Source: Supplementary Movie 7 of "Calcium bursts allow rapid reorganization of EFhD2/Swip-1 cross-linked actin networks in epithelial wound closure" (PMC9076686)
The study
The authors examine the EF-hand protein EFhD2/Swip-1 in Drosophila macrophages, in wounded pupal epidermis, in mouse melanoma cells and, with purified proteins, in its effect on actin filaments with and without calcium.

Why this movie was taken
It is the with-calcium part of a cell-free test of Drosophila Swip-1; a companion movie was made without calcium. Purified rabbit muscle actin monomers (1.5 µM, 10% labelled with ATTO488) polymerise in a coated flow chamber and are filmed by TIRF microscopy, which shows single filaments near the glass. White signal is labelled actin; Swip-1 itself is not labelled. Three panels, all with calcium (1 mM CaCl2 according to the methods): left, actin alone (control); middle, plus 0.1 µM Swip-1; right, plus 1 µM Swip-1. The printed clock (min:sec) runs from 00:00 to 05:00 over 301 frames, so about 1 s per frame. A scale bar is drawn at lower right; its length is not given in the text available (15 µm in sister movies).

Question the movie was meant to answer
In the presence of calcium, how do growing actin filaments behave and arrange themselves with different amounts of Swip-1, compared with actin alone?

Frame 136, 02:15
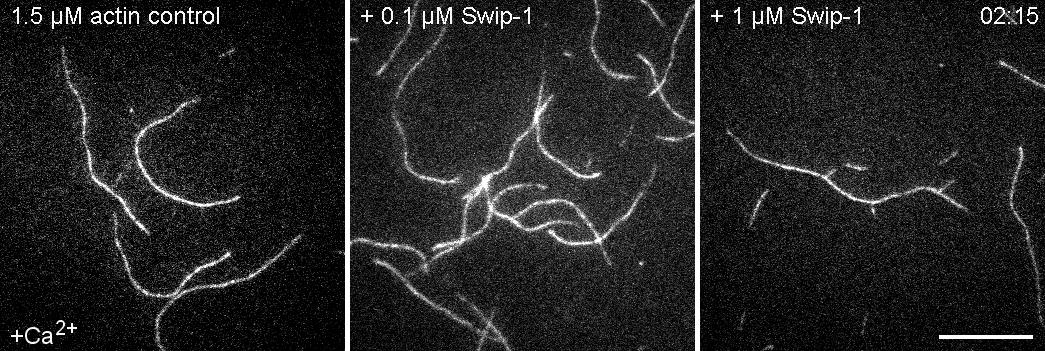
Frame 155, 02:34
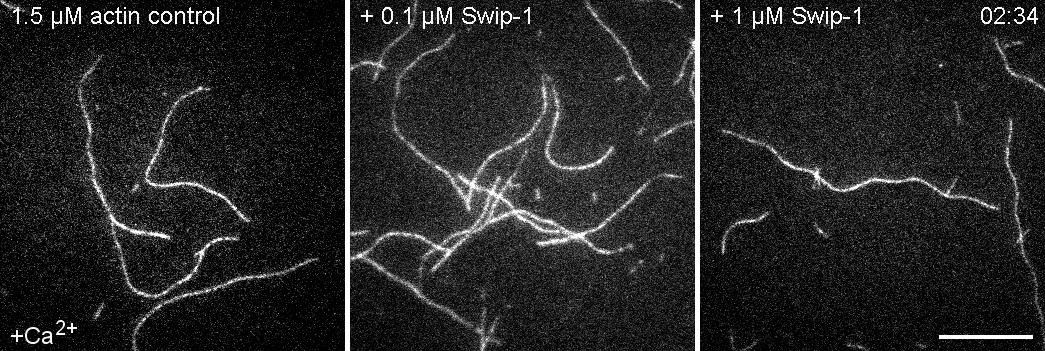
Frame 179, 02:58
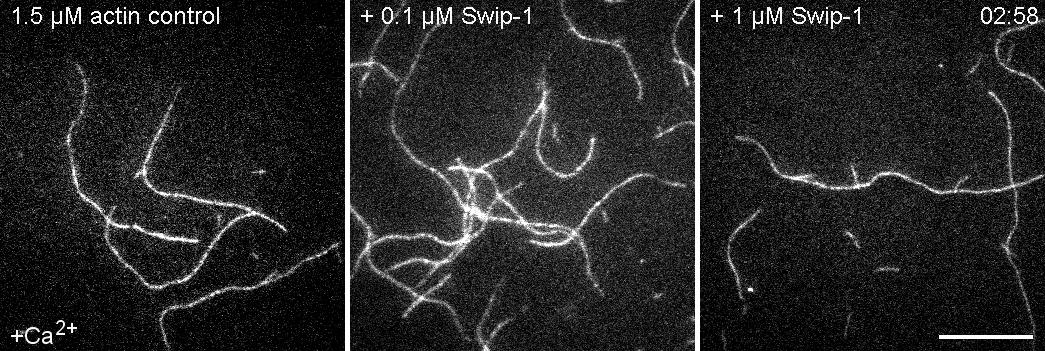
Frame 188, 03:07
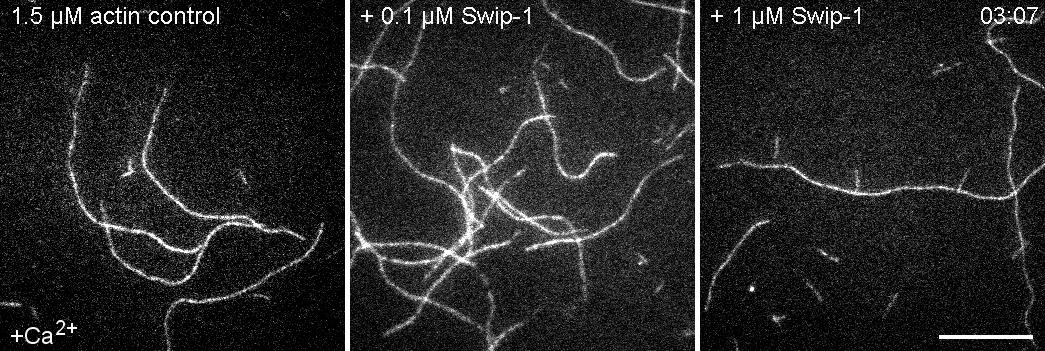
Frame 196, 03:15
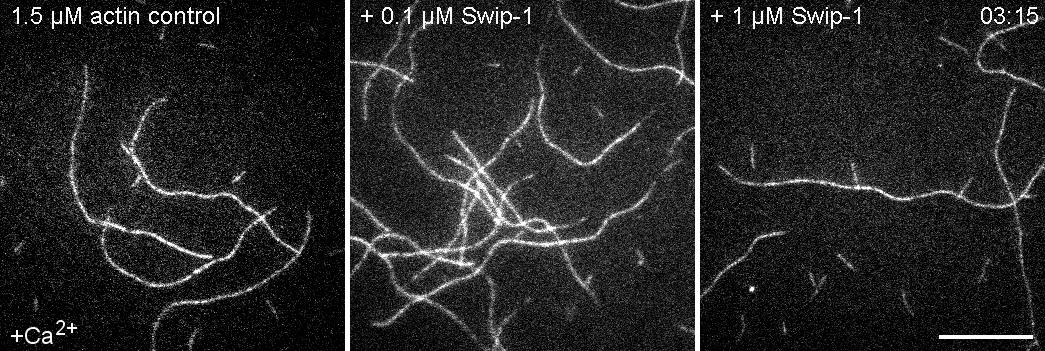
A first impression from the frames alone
Two filament populations: one short filament elongates fully while its neighbours stay short for minutes. A short filament seen at about 02:00 to 02:17 lengthens to roughly a scale bar or more by 03:07. Short filaments of similar starting size in the same chamber, including the middle partner on the long filament, remain a small fraction of a scale bar to 05:00. This comparison does not depend on the uncertain scale bar or clock. All barbed ends share one monomer pool, so free ends should grow alike. The short class may have blocked, capped or damaged barbed ends, or may grow only from pointed ends. Short filaments also appear in actin alone, so Swip-1 need not be the cause. Replacement of one short filament by another between sampled frames could mimic lack of growth.

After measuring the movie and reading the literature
Some actin filaments grow, others stay short
In one chamber a few actin filaments lengthen quickly while dozens of equally short tracks barely lengthen for minutes; this also happens without Swip-1, and the cause, perhaps blocked growing ends, was not tested.

First, what was not tested: no end was marked, no capper was measured, and calcium was never varied at constant actin. The cause is therefore inference. The calcium link also failed to hold cleanly: Movie 4, made without calcium, has 9 slow tracks of 21, and 7 of 8 among those starting late.

What is seen is solid. Actin filaments with free barbed ends in one monomer pool should grow alike. In the 1 µM Swip-1 panel the lower-left filament arrives as a short sharp rod and lengthens from 29 to 120 pixels in 66 frames, 1.53 pixels per frame, as fast as the long central filament at 1.58. Meanwhile neighbouring short filaments gain about a tenth of that: 26 to 31 pixels over 86 frames in one, 23 to 37 over 111 in another. Across the three panels 48 of 48 persistent short tracks are slow. This is a count of tracks that stay trackable, which favours non-growers, not a fraction of all filaments. A late arrival still grows at 1.73 pixels per frame, so monomer is not exhausted. The 'middle partner' on the long filament could not be identified securely to the end.

Swip-1 is not required: 12 of 12 short tracks in actin alone are slow. Slow short tracks occur in all five other movies opened. They are commoner in calcium halves of Movies 6, 8 and 9, 21 of 28 against 5 of 16, and rarer in Movie 5 without calcium, where 17 of 21 tracks grow. But actin dose was doubled with calcium, and the clean actin-alone comparison has only three short tracks without calcium.

Blocked or inactive barbed ends, with slow pointed-end growth, are the simplest account; the tenfold ratio suits it, the absolute rates run up to twofold high. Capper traces or damaged actin are both possible. Dimmer signal leaves partial tilt out of the lit layer as a lesser rival.

Fig. 3h shows that frames are 3 s apart, so the printed clock is three times too short and slow filaments persist for over five minutes.

The paper shows these filaments in Fig. 3h and scores attachments with them, but neither the text passages read, Fig. 3 nor Fig. S3 reports their lack of growth. The mutant's near-absence of detachment with calcium speaks against short filaments alone explaining the paper's result. Capped and non-growing ends are well known. This is an ordinary behaviour, newly noted in these assays.

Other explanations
(1) Replacement or identity swaps: unlikely for the class given tracks of 38-86 detections and sheet 30, possible for the middle partner; 0.05 for the whole. (2) Lower-left filament only settling into the lit layer: disfavoured, it is a sharp rod that lengthens steadily for over 60 frames at the central filament's rate; 0.03. (3) Slow filaments tilted or partly outside the layer: they are dimmer (mostly 61-104 against 103-133 for fast 1 µM filaments), though two ends are visible while they rotate; not tested directly; 0.12. (4) Swip-1 caps: not necessary, as actin alone shows slow tracks; an added effect is not excluded; 0.05. (5) CapZ traces or damaged/inactive actin without any calcium role: about 0.35, within the blocked-end explanation and now favoured over a calcium-activated capper by Movie 4. (6) Young filaments without time to grow: disfavoured, free-ended growth would add about 100 px in a 65-frame track. (7) Monomer exhaustion: disfavoured here because the top filament grows at 1.73 px/frame to the end; it may contribute to late slow tracks in Movie 4.

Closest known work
Nearest opened: PMC7509490 (passages): 10 nM Flightless-I cuts TIRF growth from 4.61 to 0.24 subunits/s by barbed-end capping, and gelsolin is described as a calcium-regulated capper, severer and nucleator. Same: filaments that do not elongate in monomer; differs: capper added, calcium-independent, whole population. PMC4375888 (opened, passages): barbed ends pause occasionally, pointed ends are mostly in a non-elongating state. Same: non-growing ends; differs: tethered filaments, no short free class. PMC1564000 (abstract only): CapZ is calcium-insensitive. PMC5156911 (abstract only): EFhd2 bundling. Left as new: only that such a slow short class exists in these cross-linking assays, including actin alone, and is used as attachment partner. Searches in checks found no report of it.

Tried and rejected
A check timed out and was rewritten. The pooled analysis of a check timed out; Movie 4 was then run alone. A Fisher value printed in a check (48/0 against 2/8) is not used as evidence: tracks are not independent, fields are one per condition and actin dose differs. Automatic follow of 'R top' and 'L mid' jumped to neighbours and was discarded for a check. The 1-s clock was rejected: it implies about 90 subunits/s and conflicts with Fig. 3h. The calcium link was weakened after Movie 4. The middle partner's identity to 05:00 could not be established.

